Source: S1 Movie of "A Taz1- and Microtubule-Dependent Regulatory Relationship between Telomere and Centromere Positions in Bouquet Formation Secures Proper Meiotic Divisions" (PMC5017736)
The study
The authors use fluorescently tagged proteins in living Schizosaccharomyces pombe to ask how telomere clustering at the spindle pole body (SPB) and the behaviour of centromeres and kinetochores are related during meiosis, comparing wild type with mutants.

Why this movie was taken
It is the wild-type reference for live imaging of a kinetochore component. The cell is a haploid carrying both mating-type genes, induced to enter meiosis in nitrogen-free medium (EMM-N); in these experiments cells were incubated for 4 h at 30°C and then observed at 25°C. It expresses GFP-tagged Nuf2, a component of the Ndc80 outer kinetochore complex, shown alone in greyscale in a single panel. A companion movie shows the same cell with an SPB marker, not displayed here. Each frame is a deconvolved maximal projection of nine planes 0.5 µm apart, taken every 10 min; 33 frames, played at 3 per second. No clock or scale bar is visible in the frames supplied.

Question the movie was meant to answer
How does the Nuf2 signal behave over time in a wild-type haploid cell going through meiosis?

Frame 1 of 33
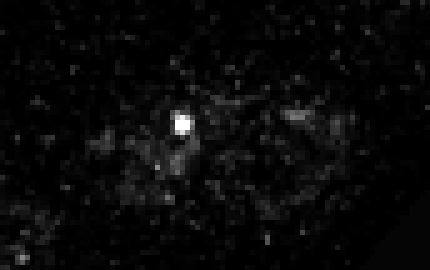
This haploid fission yeast cell carries its genome on three chromosomes, each with a centromere on which a kinetochore can assemble. Nuf2 belongs to the Ndc80 complex, the outer kinetochore part that binds microtubules. In proliferating cells, earlier work shows that the centromeres are gathered beside the spindle pole body (SPB) with Nuf2 loaded, so all the kinetochores merge into one spot. Starvation for nitrogen, with both mating-type genes present, pushes even a haploid into meiosis. The telomeres then gather at the SPB, the centromeres let go, and SPB-led microtubules pull the nucleus back and forth in the "horsetail" stage. Ndc80 components are known to leave the centromeres during this prophase and return before the meiotic divisions. The movie tests when Nuf2 goes and comes back in one living cell.

Now Nuf2 is concentrated in a single compact, intense focus, with no second spot of comparable strength. This fits clustered centromeres still bearing outer kinetochores, so the cell has probably not yet entered the horsetail stage. Attachment to the SPB is an inference, because the SPB is not shown. The faint surrounding haze is probably autofluorescence or unbound protein, too weak to interpret as kinetochores.

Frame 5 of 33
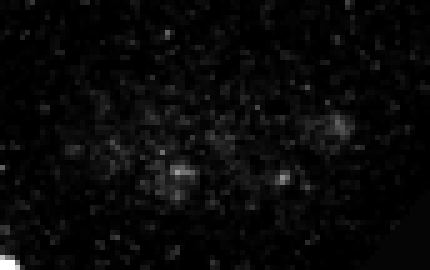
The outer kinetochore comes apart early in this cell, as the Ndc80 complex leaves the centromeres. Nuf2 is still one compact focus at 10 min, displaced within the cell but clearly weaker, with less than half the bright area it had at 0 min against a similar background. By 20 min the focus is gone, and it has not returned by 40 min. The release is therefore probably already under way at 10 min and complete within about 20 min. A microscope-wide loss of signal is unlikely, because an intense focus, probably in a neighbouring cell, is seen at the edge of the view at 20 and 40 min.

This matches the known meiotic-prophase loss of Ndc80 components, which is thought to release centromeres from the SPB (PMC1899494). In a companion recording of this cell with an SPB marker, the focus lies beside the SPB at 0 and 10 min and both shift together, so the early displacement is movement of the still-attached cluster. From 20 min the SPB has no Nuf2 beside it, and between 30 and 40 min it travels over a third of the cell length, as expected of the horsetail stage. The weak patches that remain may be autofluorescence or dispersed Nuf2; one stays almost still from 20 to 40 min, so residual protein cannot be excluded.

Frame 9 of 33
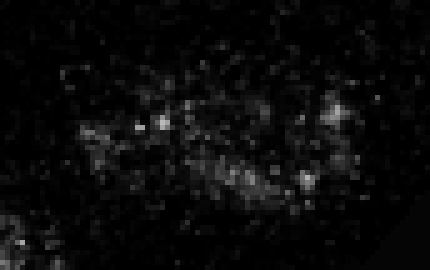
The cell keeps its outer kinetochores disassembled: no compact Nuf2 focus returns between 40 and 80 min, so the centromeres have now lacked detectable Nuf2 for about an hour. That duration argues for a sustained prophase state rather than a brief loss. It fits the horsetail stage, when earlier work places the telomeres at the SPB and leaves the centromeres free of it, though neither is shown here.

The remaining weak patches rearrange from one time point to the next, at times forming an arc around a darker area. That favours cytoplasmic autofluorescence, perhaps from mitochondria, over Nuf2 held on three centromeres, but dispersed Nuf2 remains possible. Their apparent brightening is not evidence of reloading, because display contrast seems to vary between frames.

The probable neighbouring cell shows a compact, intense focus at 50 and 60 min, so clustered Nuf2 would have been detectable. By 80 min that focus is no longer visible, having either left the view or dispersed.

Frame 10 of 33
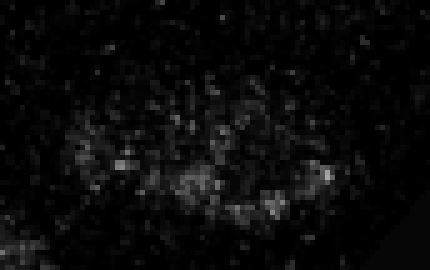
The cell still holds its centromeres without detectable Nuf2 at 90 min, at least 70 min after the focus was lost, so outer kinetochore reassembly has not visibly begun. The weak patches have changed places again, and none has the compactness or intensity of the starting focus. They now lie mostly along one side of the cell, partly bordering a darker region that may be the nucleus or a vacuole. Signal lying outside a nucleus would favour cytoplasmic autofluorescence over kinetochores, but no nuclear marker is shown to settle this.

The persistence suggests that the cell actively maintains the prophase state, probably by keeping Ndc80 components off the centromeres until it prepares for meiosis I. In earlier work the horsetail stage lasts a couple of hours or so, so a continued absence is expected here. The probable neighbour also shows only diffuse signal, with no focus in view.

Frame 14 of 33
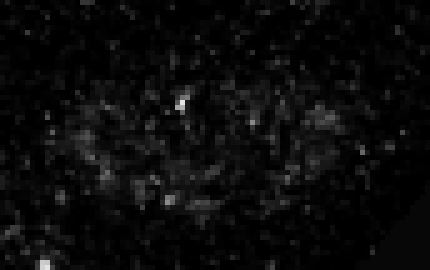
The cell still has no established outer kinetochore focus at 130 min, about 110 min after Nuf2 was lost, so it probably remains in meiotic prophase. Small bright points do appear, with a ragged patch toward one end at 100 min and at least two separate spots at 110 min, but these do not persist, as expected of moving autofluorescent material or noise rather than stable Nuf2 reloading.

One point deserves following: a weak streak at 120 min and a small spot at 130 min lie almost in the same place, near one side of the cell, with a spot not far away at 110 min. It could be the first Nuf2 returning to a centromere, but it is only a few pixels across, much weaker than the starting focus, and unproven without a centromere marker.

The probable neighbour shows compact signal again at the edge of the view at 130 min, so its earlier disappearance cannot be read as lasting Nuf2 dispersal.

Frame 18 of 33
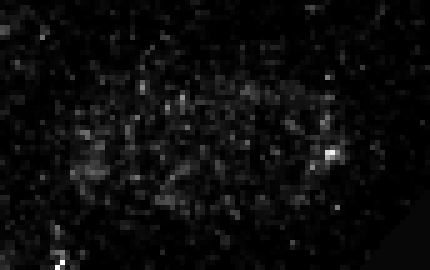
The cell still has no stable outer kinetochore focus at 170 min, so its centromeres have lacked established Nuf2 for about 150 min. Earlier work suggests that prophase should be nearing its end, but nothing here shows entry into meiosis I.

The possible early return raised at 130 min is not supported. The brightest spot at that time is gone by 140 min, while a dimmer one on the opposite side stays within a small area until 160 min, then leaves only a diffuse patch. Nuf2 reloading for division would be expected to strengthen and persist, so slow-moving autofluorescent material is more likely.

A new candidate lies near one cell end, where a small spot recurs in nearly the same place at 160 and 170 min and is now the brightest point in the cell. It could be Nuf2 beginning to reload, but weak signal was already nearby at 140 min, and two time points cannot separate reloading from cytoplasmic background.

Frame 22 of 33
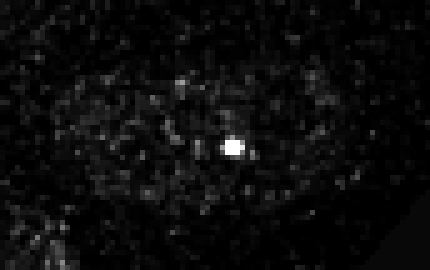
The cell now rebuilds its outer kinetochores: Nuf2 returns as one compact, intense focus at 200 min after no stable focus at any time point from 20 to 190 min. Reloading therefore becomes visible within one 10-min interval. The candidate near the cell end at 170 min was not its precursor, since it had faded to diffuse signal by 180 min. Return of Ndc80 components in late prophase, before the first division, is known from earlier work (PMC1899494).

By 210 min the focus is larger and has shifted from near one side to the middle of the cell, consistent with more Nuf2 loading and with chromosomes moving inside the nucleus.

The kinetochore is reassembling away from the SPB. The companion recording of this cell still shows a single SPB, and the Nuf2 focus lies about a fifth of the cell length from it at 200 min and nearly a third at 210 min, unlike the adjacent pair at the start. Outer kinetochores can therefore re-form here without first returning to the SPB. A single focus suggests that the three centromeres are close together even so, but Nuf2 might also be strong on only one of them. No second focus or separation shows division yet.

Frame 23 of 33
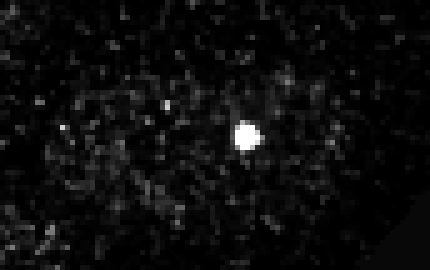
The cell is probably still loading Nuf2 onto its kinetochores. The single focus has now persisted at three successive time points, and its saturated core covers more than twice the area it did at 210 min, while the surrounding haze is no brighter, so a simple change in display contrast is unlikely. Return therefore appears abrupt in onset, but loading builds over at least 20 min. Because the core is saturated, its width may reflect more Nuf2, centromeres slightly spread within the cluster, or both.

The kinetochores have moved only slightly and have not split into separate foci, so no segregation is visible at 220 min. The strengthening fits preparation for meiosis I, when Ndc80 complexes must capture spindle microtubules, though neither the spindle nor the SPB is shown. The isolated weak points elsewhere are too small and transient to identify as unclustered centromeres, but a weakly loaded one could go undetected.

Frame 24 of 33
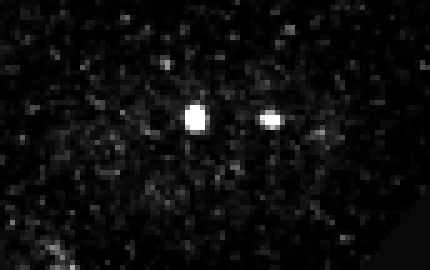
The cell has separated its kinetochores into two groups on what is probably the meiosis I spindle. The single Nuf2 focus at 220 min is replaced at 230 min by two compact, intense foci lying on either side of its former position. Both kept Nuf2 while moving apart, so the outer kinetochores stayed assembled, unlike in prophase, as expected if they are attached to spindle microtubules. The companion recording of this cell supports this: the single SPB of 220 min has become two, one just beyond each focus on the same line, and each focus lies about a fifth of the pole-to-pole distance from its SPB.

The groups are unequal: the saturated core of one covers more than twice the area of the other. A haploid has no homologues to pair, and earlier work shows that sister kinetochores rarely segregate to opposite poles in meiosis I, even without chiasmata, when their cohesion is protected (PMC8061696). Its three chromosomes could therefore split two to one. Saturation prevents counting, however, and unequal loading or focus could contribute. One time point cannot separate early anaphase from metaphase, when centromeres in cells lacking chiasmata also oscillate between the poles (PMC8061696); continued separation would favour anaphase.

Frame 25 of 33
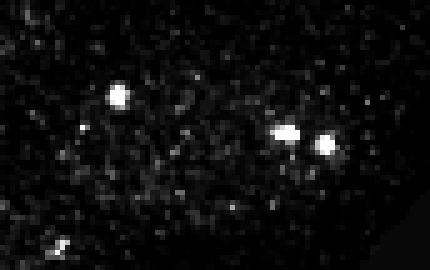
The cell is probably carrying its chromosomes apart in anaphase I, with one kinetochore trailing. By 240 min one Nuf2 focus lies toward one side of the cell and two lie close together toward the other. The gap between the two sides has more than doubled in 10 min, along a slightly tilted axis. In the companion recording of this cell the two SPBs have also moved about 75% farther apart, so the spindle itself has probably elongated, which favours anaphase over kinetochores scattered on a metaphase spindle.

Of the two foci that share a side, the outer one sits at its SPB, while the inner one lags behind by about a fifth of the pole-to-pole distance and is stretched along the spindle axis. That would fit a partnerless chromosome still pulled toward both poles, since earlier work finds that sister kinetochores without chiasmata often attach to both (PMC8061696), though its attachments are not shown.

Three strong foci match the three centromeres of a haploid if each is a chromosome whose sister kinetochores stay together. However, separated sisters or overlapping centromeres could give the same pattern. The larger focus at 230 min now has only a single focus on its side, so focus size was a poor guide to the split, unless a kinetochore switched sides or the spindle turned.

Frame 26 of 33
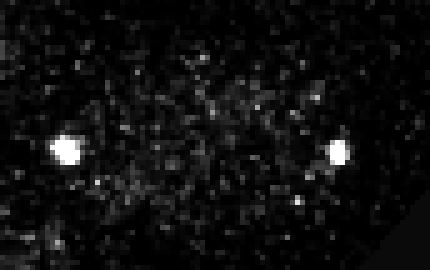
The cell completes much of its meiosis I segregation, with its kinetochores now gathered into one compact Nuf2 group near each end. By 250 min the groups are roughly 25 to 55% farther apart, depending on which of the earlier paired foci is used as the reference, and their axis has swung close to the cell's long axis. This fits late anaphase, with an elongating spindle pushing the poles apart and aligning within the narrow cell. The companion recording of this cell agrees: its SPBs lie at the outer edges of the two groups and are about 25% farther apart than at 240 min.

The trailing focus of 240 min is no longer separate, so it has joined one of the two groups. The nearer pole is the simplest destination. However, the opposite focus has grown, its saturated core now at least twice its earlier area, and is the larger of the two. The trailing kinetochore, or one of its sisters, could instead have crossed to that side, so the two-to-one split at 240 min cannot be assigned to the final poles. Saturation prevents a count. Both groups keep strong Nuf2, so outer kinetochores have not been dismantled as they were in prophase.

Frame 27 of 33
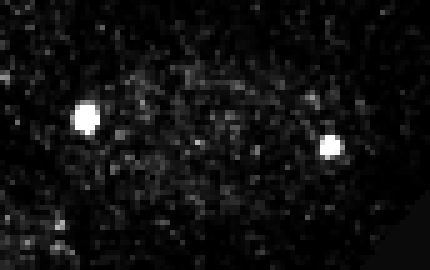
The cell has probably finished anaphase I and entered the short gap before meiosis II. Its two kinetochore groups have stopped separating: by 260 min they are about 10% closer together than at 250 min, and the group near one end has moved inward and toward one side while the other has shifted only slightly. An elongating spindle would keep pushing them apart, so the spindle has probably disassembled, leaving two nuclei free to relax and drift independently. A tilt of the axis out of the projection plane could also shorten the apparent distance, and no spindle is shown.

Both groups remain single, compact and intense, so the cell is keeping Nuf2 on its kinetochores between the divisions rather than releasing it as in prophase. That would leave them ready to capture meiosis II spindles. The same group is still the larger, which would fit two chromosomes there and one opposite, but saturation prevents counting. Neither group has split, so meiosis II segregation is not yet visible.

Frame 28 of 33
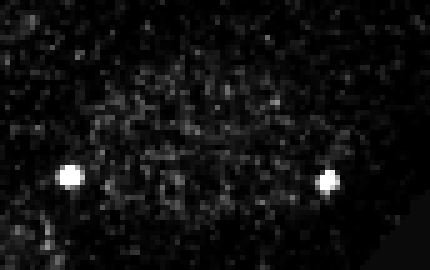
The cell holds its two kinetochore groups apart between the meiotic divisions, with neither visibly splitting for meiosis II by 270 min. Both groups have moved toward the same side of the cell, the larger by nearly twice as much as the other. The unequal movement fits two separate nuclei repositioning independently after the meiosis I spindle is gone, although rotation or drift of the cell could account for part of it. Their separation has risen only about 5%, regaining some of the earlier shortening, which is too little to indicate renewed spindle elongation.

Nuf2 remains compact and intense in both groups, so the outer kinetochores persist. Both saturated cores are somewhat smaller, the larger by about a third, and now nearly match. Tighter clustering or a focus change could explain this, as could slight Nuf2 loss. The size difference is therefore weak support for the two-to-one split favoured at 260 min.

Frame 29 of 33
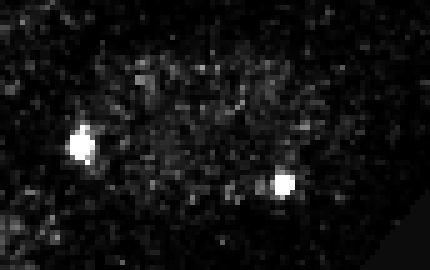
One kinetochore group changes shape while the other remains compact, but meiosis II is not shown to have begun. By 280 min the first group's saturated core has grown by roughly half and is stretched across the cell's long axis, with a small projection at each end. Kinetochores being pulled apart on a short new spindle could look like this, and the timing is plausible: in the study's recording of a wild-type zygote, second-division spindles appear about 20 to 25 min after the first spindle breaks down. However, no separate foci are resolved, and the companion recording of this cell shows only one SPB spot at this group, so there is no sign of the two poles such a spindle needs. Loosened clustering, more Nuf2 or movement during imaging could equally explain the shape.

The groups have also come about 20% closer, the compact one moving mainly inward and the stretched one mainly sideways. This independent movement supports the earlier view that the meiosis I spindle no longer holds the nuclei apart. Nuf2 stays strong in both groups, so the outer kinetochores persist between the divisions.

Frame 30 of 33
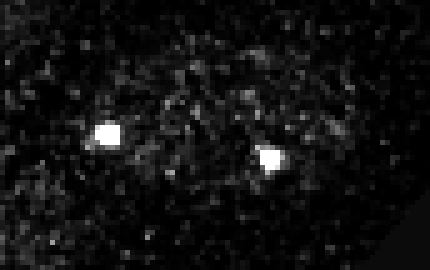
The stretched kinetochore group has drawn back into one compact focus by 290 min, so its shape at 280 min did not lead to a split. Its outline has shrunk by roughly a quarter and lost both projections, while its brightest core is no smaller, so the change is one of shape more than of Nuf2 amount. Brief loosening of the cluster or movement during imaging would explain it. An early spindle whose kinetochores regrouped is less likely, because the companion recording of this cell still shows only one SPB spot at each group.

The two groups are again about 20% closer, the previously stretched one moving mainly inward and the other mainly sideways within the field. A second successive approach suggests that the two nuclei are drifting toward each other, as expected without a meiosis I spindle holding them apart, though tilting of the axis between them could contribute. Nuf2 remains strong on both, so the cell keeps its outer kinetochores assembled and is probably still between divisions or just preparing for meiosis II.

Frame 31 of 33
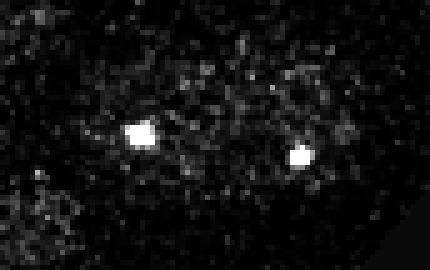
The cell keeps two separate kinetochore groups, and meiosis II segregation is still not visible at 300 min, about 50 min after late anaphase I. Each group remains one compact, intense Nuf2 focus, so the outer kinetochores stay assembled. One saturated core is larger than the other, but size has fluctuated between time points and does not show sister kinetochores separating. The companion recording of this cell shows one SPB spot at each group. A very short meiosis II spindle could still be unresolved, but in the study's wild-type zygote the second division is finished about 50 min after the first, so this cell is probably slower.

The approach of the two groups has stopped: their separation changes by only about 2%. Both shift a similar distance in the same direction along the cell's long axis, while the cell's own faint cytoplasmic signal moves far less. The two nuclei have therefore probably been carried together within the cell, one toward the centre and the other toward its end, rather than the whole cell drifting. What moves them is not shown.

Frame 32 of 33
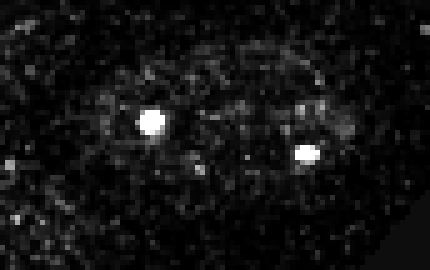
The cell still holds its kinetochores as two compact, Nuf2-rich groups at 310 min, so meiosis II segregation is not visible about an hour after late anaphase I. Neither focus has divided. One is slightly wider along the cell's long axis, but without gaining area, and the brief stretching at 280 min showed that such a change need not lead to a split. Sister kinetochores on a short, early meiosis II spindle could still merge into one focus at this resolution.

The distance between the groups is almost unchanged, about 2% less, yet one group has moved more than twice as far as the other, on a diagonal both inward and sideways. The cell as a whole has shifted much less, so the two nuclei are probably still repositioning independently. Continued strong Nuf2 on both groups means that the outer kinetochores remain assembled, which should leave them able to capture meiosis II microtubules, although no spindle is shown.

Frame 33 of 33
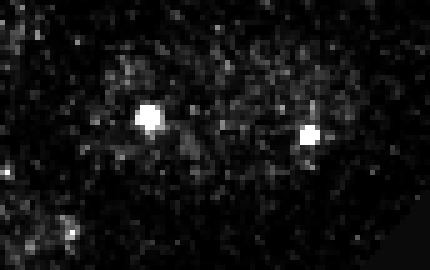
The cell ends the movie with Nuf2 still on two compact kinetochore groups, so meiosis II segregation is not seen by 320 min, about 70 min after late anaphase I. The group that was slightly wider at 310 min is rounder again, so that widening was not the start of a split. The faint streak and spot beside it are far weaker than either group and cannot be read as separated sister kinetochores. A second division may simply come later, or sisters on a short spindle may remain unresolved.

One group has moved mainly sideways, over three times as far as the other, while their separation has grown only about 2%. This again fits independent nuclear repositioning rather than spindle elongation.

Across the movie, Nuf2 is undetectable as a kinetochore focus from 20 to 190 min, returns by 200 min before the kinetochores separate, and then persists. The outer kinetochore is therefore dismantled for meiotic prophase, probably to free the centromeres from the SPB, but not between divisions.

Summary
Nuf2 is part of the Ndc80 complex, which links centromeres to spindle microtubules. In proliferating fission yeast, centromeres cluster at the SPB with Nuf2 loaded. Earlier work shows that meiotic prophase reverses this arrangement: telomeres gather at the SPB, centromeres detach and the outer kinetochore comes apart (PMC1899494).

This haploid cell begins with one compact Nuf2 focus, already weaker at 10 min and gone by 20 min. No stable focus is seen through 190 min. Nuf2 returns as a single focus at 200 min and grows until 220 min, suggesting continued loading. The kinetochores then separate, into two foci at 230 min and three at 240 min, one opposite two, with one trailing. By 250 min they form two distant groups, as expected of anaphase I. Both groups keep strong Nuf2 to 320 min, shifting position without a lasting split. Meiosis II segregation is not seen.

This movie shows only Nuf2, but the companion recording of the same cell adds the SPB. The first focus lies beside the SPB, and the SPB then travels back and forth without Nuf2, supporting the horsetail stage. The reloaded focus appears away from the SPB. From 230 min two SPBs flank the kinetochores and move apart until 250 min, supporting a meiosis I spindle, though microtubules and DNA are not shown.

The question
The movie answers clearly for the main pattern: Nuf2 is present as one focus, lost for a long period, reloaded before division and retained afterwards. Frames 1 and 2 show the first focus, and frames 3 to 20 show no stable one, only weak spots that do not persist, the brightest in frames 11 and 12. Nuf2 returns at frame 21, and frames 24 to 26 show separation. The absence lasts between 170 and 190 min, given 10-min sampling.

The answer is partial beyond that. Frames 27 to 33 show two persistent groups but no second division. Weak residual Nuf2 during prophase cannot be excluded, and this is one cell. In the bqt1Δ cell of the study, Nuf2 stays near the SPB at many time points during prophase, which makes the wild-type loss and distant return informative, though that too is one cell.

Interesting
1. Nuf2 reappears as one focus well away from the SPB, about a fifth of the cell length at 200 min and nearly a third at 210 min, then closer at 220 min. Centromeres may stay gathered without the SPB, or one centromere may load first. Confidence is high for the separation from the SPB, low for the cause. Imaging Nuf2 with an inner centromere marker and the SPB every minute would separate these.

2. Three foci at 240 min could be three chromosomes segregating two to one, one of them lagging and stretched along the spindle axis. By 250 min the opposite group has grown, so the laggard or one of its sisters may have crossed. Confidence is high that one focus trails, low for its origin and destination, because the foci are saturated. Tagging one centromere on each chromosome, with labelled tubulin, would test it.

3. The groups stay unsplit for about 70 min after late anaphase I, although one stretches briefly at 280 min, and each keeps a single SPB spot. In the study's wild-type zygote the second division is over about 50 min after the first, so meiosis II is probably late or blocked here; being haploid, imaging, or different conditions could each contribute. Confidence is high that no lasting split is visible, low for the explanation. Longer imaging with tubulin and securin or cyclin markers, comparing haploid with diploid meiosis, would help.

